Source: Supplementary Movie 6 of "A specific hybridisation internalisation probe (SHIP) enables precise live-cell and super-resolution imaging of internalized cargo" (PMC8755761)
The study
The authors test whether SHIP, a DNA-based assay developed for flow cytometry, can be used in microscopy to follow antigen taken up through the B cell receptor. Anti-IgM, a surrogate antigen, carries a fluorescent single-stranded DNA probe (FIP). A complementary quenching probe (QP), added to the medium, is designed to quench FIP still outside the cell.

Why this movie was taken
It is part of the live-imaging tests. A mouse A20 D1.3 B cell (IgM receptor) was loaded with LysoTracker Green, which stains acidic compartments, attached to fibronectin, labelled on ice with ATTO 647N-FIP-anti-IgM and moved to 37 °C. Left: antigen (magenta); middle: LysoTracker (cyan); right: merge. Spinning disk confocal, one slice, one frame every 5 s. The clock (min:s after triggering endocytosis) runs from 13:00 to 19:15; QP is added at about 15:20 without stopping acquisition. Scale bar 5 µm.

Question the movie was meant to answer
Where is the antigen signal relative to acidic compartments over time, and how does each channel look before and after QP addition?

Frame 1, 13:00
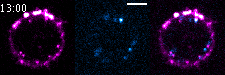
This B cell gathers antigen through its IgM receptors. In B cells generally, bound anti-IgM crosslinks receptors into clusters, triggers signalling through Igα/Igβ, and is taken up both by clathrin-coated pits and, for activating antigen, by a clathrin-independent route that uses endophilin A2 (PMC8419706). Endosomes then carry it into increasingly acidic late endosomes and lysosomes, where natural antigen is cut into peptides for MHC class II. LysoTracker accumulates in those acidic compartments. FIP shines both on the surface and inside, so fluorescence alone cannot separate the two; QP, which should reach only exposed FIP, is about to test which antigen is still outside.

Thirteen minutes after warming, much of the antigen still lies at or close to the plasma membrane, tracing the cell outline. Receptors have gathered it unevenly, with the largest clusters along one side, probably an early or partial cap. Smaller puncta just inside the outline are candidate endosomes, but in one slice some could be membrane folds. The acidic compartments are few and also peripheral, perhaps because a large nucleus fills the dark centre; B cells are also reported to send antigen first to peripheral processing endosomes, which gather near the nucleus only after 30 to 60 min (PMC10649364). One overlaps antigen directly beneath the big clusters, suggesting delivery into an acidic compartment, although optical blur could merge neighbours. Another sits beside an antigen punctum without merging, so antigen and acidic compartments are still mostly separate.

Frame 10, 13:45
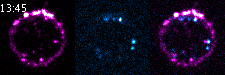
The cell holds its surface antigen cluster in place while its internal compartments keep moving. The large receptor clusters barely shift over 45 s, as expected for crosslinked receptors, perhaps anchored by cortical actin. Antigen puncta well inside the outline come and go within seconds, fitting small endosomes moving through a single slice. One stays near the cell's middle until about 13:30, so the nucleus probably does not fill the whole dark centre as I suggested.

Along one flank, two acidic compartments become distinct and brighter from about 13:20, through drift into focus or greater LysoTracker accumulation. An antigen punctum appears against one by 13:40 and is still beside it, unmerged, at 13:45. This could be docking before fusion or a chance encounter. Beneath the cap, an acidic compartment persists with antigen overlapping its edge, but blur from the intense surface signal keeps delivery there unproven. Most antigen remains peripheral and outside acidic compartments.

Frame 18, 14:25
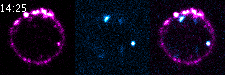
The cell appears to bring one antigen-carrying endosome together with its acidic compartments, strengthening the docking idea over a chance encounter. On the flank, the antigen punctum stays against the upper compartment, then slides round it into the gap between the pair by about 14:00 to 14:10. The two compartments draw close by 14:20, and at 14:25 a single acidic spot coincides with the antigen. Tethering followed by fusion would deliver antigen to a degradative compartment this way. However, the second compartment may have left the slice, and vesicles stacked within the resolution limit would look the same, so lasting co-movement would be better evidence.

Beneath the cap, one acidic compartment brightens from about 14:00 while its neighbour fades after 13:50, probably from movement through the slice. It lies beside the surface antigen, mostly separate from it. The cap itself holds its place, and most antigen remains peripheral, outside acidic compartments, before QP arrives.

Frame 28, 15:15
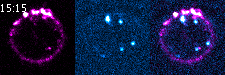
The cell keeps its acidic compartments in contact with antigen-carrying endosomes, and one contact lasts about half a minute. On the flank, the antigen that met an acidic spot at 14:25 stays with it until 14:55. The two part by roughly half a micrometre at 14:35, rejoin, then shift along the flank together and dim together. This shared movement favours docking over a chance encounter, and leaves early delivery possible. The brief separation argues that they had not fully fused by 14:35. By 15:10 an acidic spot is bright there again without antigen; it could be another compartment entering the slice, or the same one after antigen has left it.

Deeper in, another acidic compartment appears at 14:40 with faint antigen overlapping it, then brightens. Antigen is faint there around 15:00, then lies against its side at 15:15, so one endosome may be lingering or several may be visiting. Beneath the cap, both acidic compartments become more distinct, probably through focus or clustering.

Surface antigen remains bright, giving the pre-QP baseline. Opposite the cap it has slipped by about a fifth since 13:00, so bleaching, endocytosis or movement toward the cap is slow. The LysoTracker background rise at 15:15 extends outside the cell, so it does not indicate acidification.

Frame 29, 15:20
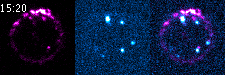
The cell's exposed antigen is starting to go dark as QP arrives, while its candidate endosomes keep their signal. Within 5 s, FIP dims around the whole plasma membrane, and one bright cluster beside the cap loses most of its fluorescence. QP has probably hybridised with accessible FIP, silencing the dye while the antigen stays on its receptors. The deep antigen punctum and the acidic compartments stay bright, arguing against bleaching or focus loss.

The cap loses less visibly: it holds far more dye, its centre was saturated on display, and QP may still be penetrating it. Some of its antigen could also already sit in pits or vesicles. Two puncta just beneath it now stand apart from the fading surface, which favours endosomes over the membrane folds I raised earlier, though later frames must confirm it.

The deep punctum shifts from the side to the upper edge of its acidic compartment, still touching but mostly separate, so this antigen appears internalised but not clearly delivered there.

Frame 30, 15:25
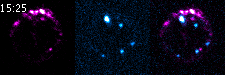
The cell's sparse surface antigen is now almost silent, 5 s after QP's first effect. FIP fades to near background along the plasma membrane opposite the cap and weakens on both flanks. Loss this fast and widespread fits DNA hybridisation at an exposed surface; endocytosis would have to move the antigen inside rather than darken it, and is unlikely to clear so much membrane in 5 s.

The deep antigen punctum keeps its brightness, as expected if an intact membrane shields its FIP from QP. It slides from the upper edge to the outer side of its acidic compartment and now stands slightly apart, so it is most likely internalised but not fused with that compartment. A punctum beneath the cap also persists, strengthening its endosome reading.

The cap and a flank cluster remain bright, perhaps mixing incompletely quenched surface antigen with antigen already enclosed. LysoTracker background falls inside and outside the cell, so sharper acidic spots need not mean stronger acidification.

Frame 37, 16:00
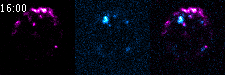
The cell's cap now loses exposed antigen to QP more slowly than the sparse membrane did. Sparse surface FIP fades only slightly further, so its fast phase is over, but the cap drops by about another third between 15:25 and 16:00 and the flank cluster also keeps fading. QP is therefore probably still reaching antigen in dense or folded membrane. What remains may be enclosed in pits or vesicles, packed too tightly for QP, or not yet hybridised; slow mixing in the medium alone would not explain why the sparse membrane finished first.

The deep punctum almost vanishes at 15:30 but returns at 15:35, fitting movement through the slice rather than quenching. It then travels outward in step with its acidic neighbour, yet the gap between them widens from about 0.8 to over 1 µm, so they may share a track or cytoplasmic flow but are not fused, and close tethering is less likely. Another antigen punctum emerges by 15:50 beside the large acidic compartment, with a small acidic spot against it, and brightens by 16:00, probably an endosome entering focus.

Small acidic spots fade; one first drifts inward from beneath the cap. The large compartment dims only slightly around 15:50 and recovers, so movement through the slice explains this better than bleaching, dye dilution by added QP or a general loss of acidity.

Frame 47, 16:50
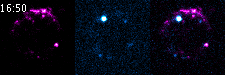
The cell appears to consolidate acidic compartments beneath the cap. Two touching lobes persist until about 16:25, then become one compact, intense spot by 16:35 that stays round at 16:50. Its total signal barely changes, which fits lobes drawing together better than added acidity. Homotypic fusion or tight clustering could do this, but saturation of the spot may hide remaining lobes. Faint antigen signal coincides with the spot, more than in other acidic spots of similar LysoTracker brightness. This may be shielded antigen already in an acidic compartment, although antigen just above or below the slice could contribute.

The deep flank punctum is missing at 16:05 and 16:10. At 16:15 an antigen punctum appears over a micrometre further along the flank, and is much brighter from 16:20, still about 1 µm from an acidic spot that has moved the same way. If it is the same endosome, its FIP is still shielded over a minute after QP's first effect, and the gain reflects focus or merging endosomes; it could also be another endosome. The acidic spot fades after 16:25.

The cap has stopped dimming and stays near the level reached at 16:05, which argues against continuing bleaching and suggests a fraction that QP cannot silence. The punctum beneath it persists. Another small punctum near the opposite membrane, visible from 16:30, may be an endosome.

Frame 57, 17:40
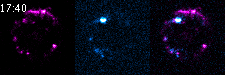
The cell is bringing shielded antigen and acidic compartments into closer contact, mostly without mixing their contents. Beneath the cap, antigen puncta flank the large acidic compartment on both sides, and faint antigen signal still coincides with the compartment itself. One punctum brightens from about 17:10 between it and a small acidic neighbour, partly overlapping that neighbour. By 17:40 the neighbour is less distinct and the punctum abuts the large compartment, perhaps docked. The large compartment stretches from round to oval, so a flexible cluster now seems at least as likely as the fusion I suggested.

Along the flank opposite the long-lived punctum, several antigen puncta sharpen. QP is still present, so these are more likely endosomes entering focus than newly exposed antigen. One carries weak LysoTracker from about 17:15 that strengthens to a clear coincidence at 17:40, so it may be an endosome that is acidifying or meeting a lysosome, but it needs longer co-movement. Lower on that flank, another punctum stays for over half a minute beside a group of dim acidic spots without merging.

The long-lived punctum stays bright without a clear LysoTracker partner, consistent with antigen held in a weakly acidic endosome. The cap persists, while the punctum beneath it fades after 17:15, probably leaving the slice.

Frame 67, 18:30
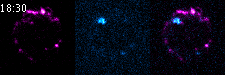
The cell keeps its main acidic compartments gathered beneath the cap, now as a visible cluster. The oval spot becomes notched by 17:50 and loses about two fifths of its LysoTracker signal by 18:00, then partly recovers while showing shifting lobes, with two bright ones at 18:20. That favours several lysosomes or late endosomes jostling together and moving through the slice over the fusion I suggested at 16:50. The faint antigen signal at its centre weakens as well, so both may have left focus. An antigen punctum stays against the cluster's inner side in most frames without merging, so docking seems plausible, but delivery remains unproven.

The flank punctum that coincided with an acidic spot at 17:40 loses most of that LysoTracker by 17:45 while its antigen persists, so the two probably overlapped for only about half a minute or the acidic partner left the slice. Nearby acidic spots fade by 18:20, and others appear briefly elsewhere, as expected for vesicles crossing one slice.

The long-lived punctum dims between 17:45 and 18:00 and recovers by 18:05, which fits a focus change because quenched FIP should not regain its signal. It is still bright about three minutes after QP's first effect, without a clear LysoTracker partner. The cap also persists, but its ragged, looping edge suggests membrane ruffles, so some of its signal may be incompletely quenched surface antigen.

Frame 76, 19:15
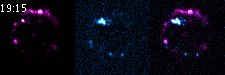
The cell ends the recording with shielded antigen meeting acidic compartments at two sites, though most antigen is still outside them. The cluster beneath the cap brightens to its highest signal of the movie and shows three lobes by 19:00, with fainter LysoTracker beside it, fitting lysosomes or late endosomes gathering or entering focus. The antigen punctum on its inner side fades by about 18:50, weakening my docking idea there. Another appears on the membrane-facing side by 18:50, brightens and partly overlaps the outer lobe to 19:15. On the nearby flank, a brightening antigen punctum coincides with LysoTracker from 18:55 in every frame to the end, their centres too close to resolve. If this is the endosome that carried LysoTracker around 17:40, it may be acidifying or meeting a lysosome again. Both sites could be docking or early delivery, but neither proves fusion. Two acidic spots opposite the cap persist without bright antigen, so not every acidic compartment has gathered beneath it.

A punctum just beneath the cap from 18:45 to 18:55 is followed by one about 1 µm deeper from 19:00 to 19:10. If they are the same endosome, it moved inward at roughly 0.2 µm/s, a speed compatible with motor transport. The long-lived punctum blurs and dims from 19:05, more likely leaving the slice than being quenched. The cap remains bright nearly four minutes after QP's first effect, at a level steady since about 16:05, so its signal alone cannot be taken as internalised antigen.

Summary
The B cell binds anti-IgM through its IgM receptors, gathers it into clusters and, as known from other work, internalises it toward acidic late endosomes and lysosomes. From 13:00 to 15:15, most antigen lay along the plasma membrane, with the largest clusters forming a stable cap. A few candidate endosomes lay inside and touched acidic compartments; one pair stayed and moved together from about 14:25 to 14:55 before antigen was lost from view.

At 15:20 QP began silencing exposed FIP, and by 15:25 sparse surface antigen was nearly dark, while a deep punctum beside an acidic compartment stayed bright. That punctum was lost for two frames at 16:05; a brighter one, possibly the same, then persisted from 16:15 to 19:00, which fits antigen shielded by an endosomal membrane. The cap lost at least half its signal by about 16:05 and then stayed steady, so it probably holds enclosed or otherwise inaccessible antigen, perhaps with some incompletely quenched surface antigen. Acidic compartments gathered or came into focus beneath the cap, forming a lobed cluster by 19:15. Faint antigen signal coincided with that large compartment for much of the time after QP, a bright punctum overlapped its outer lobe at the end, and a flank punctum coincided with weak LysoTracker around 17:40 and from 18:55. None of these proves delivery.

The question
The movie answers partly. Antigen was mainly at the membrane before QP (13:00, 15:15), and its bright internal puncta lay mostly beside acidic compartments rather than in them. QP removed over nine tenths of the displayed signal from sparse membrane opposite the cap within 10 s but spared a deep punctum (15:15 versus 15:25), making the remaining puncta easier to see at 17:40. Acidic spots also stayed visible across QP addition; the brief background change at 15:15 to 15:20 extended outside the cell, and the large acidic compartment kept nearly the same total signal to 16:50, so no clear QP effect on acidity appears. By 19:15 overlap was still partial and local. One slice, optical blur, display saturation and the persistent cap prevent a firm measure of delivery or of total internalised antigen.

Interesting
First, the cap dimmed over about 45 s, much more slowly than sparse membrane, and then kept its signal to the end. Dense receptor clusters or membrane folds may exclude QP, or the antigen may sit in closed pits. In the authors' companion recording at 10 min, even a dense surface cluster lost most of its FIP within about 10 s while an unquenched anti-IgM label stayed, so density alone need not block QP. I am confident of the persistence, not the cause. Adding QP to cells kept on ice, then using an acid wash or a membrane-impermeant antibody against anti-IgM, would help separate these.

Second, acidic compartments concentrated beneath the cap, although two small ones persisted opposite it. B cells can polarise lysosomes toward antigen at an immune synapse, and this may be similar. Confidence is low to moderate in one slice of one cell. Volumetric imaging with a centrosome marker, with and without microtubule disruption, would test it.

Third, the long-lived punctum lacked a clear LysoTracker partner for minutes, while a neighbouring endosome gained LysoTracker more than once. Endosomes of similar age may thus differ in acidity, and the first may be slowly maturing or recycling. Confidence is low, because its identity was interrupted by focus changes and LysoTracker was dim. Tracking in three dimensions with Rab5, Rab11 and LAMP1 markers would identify it.

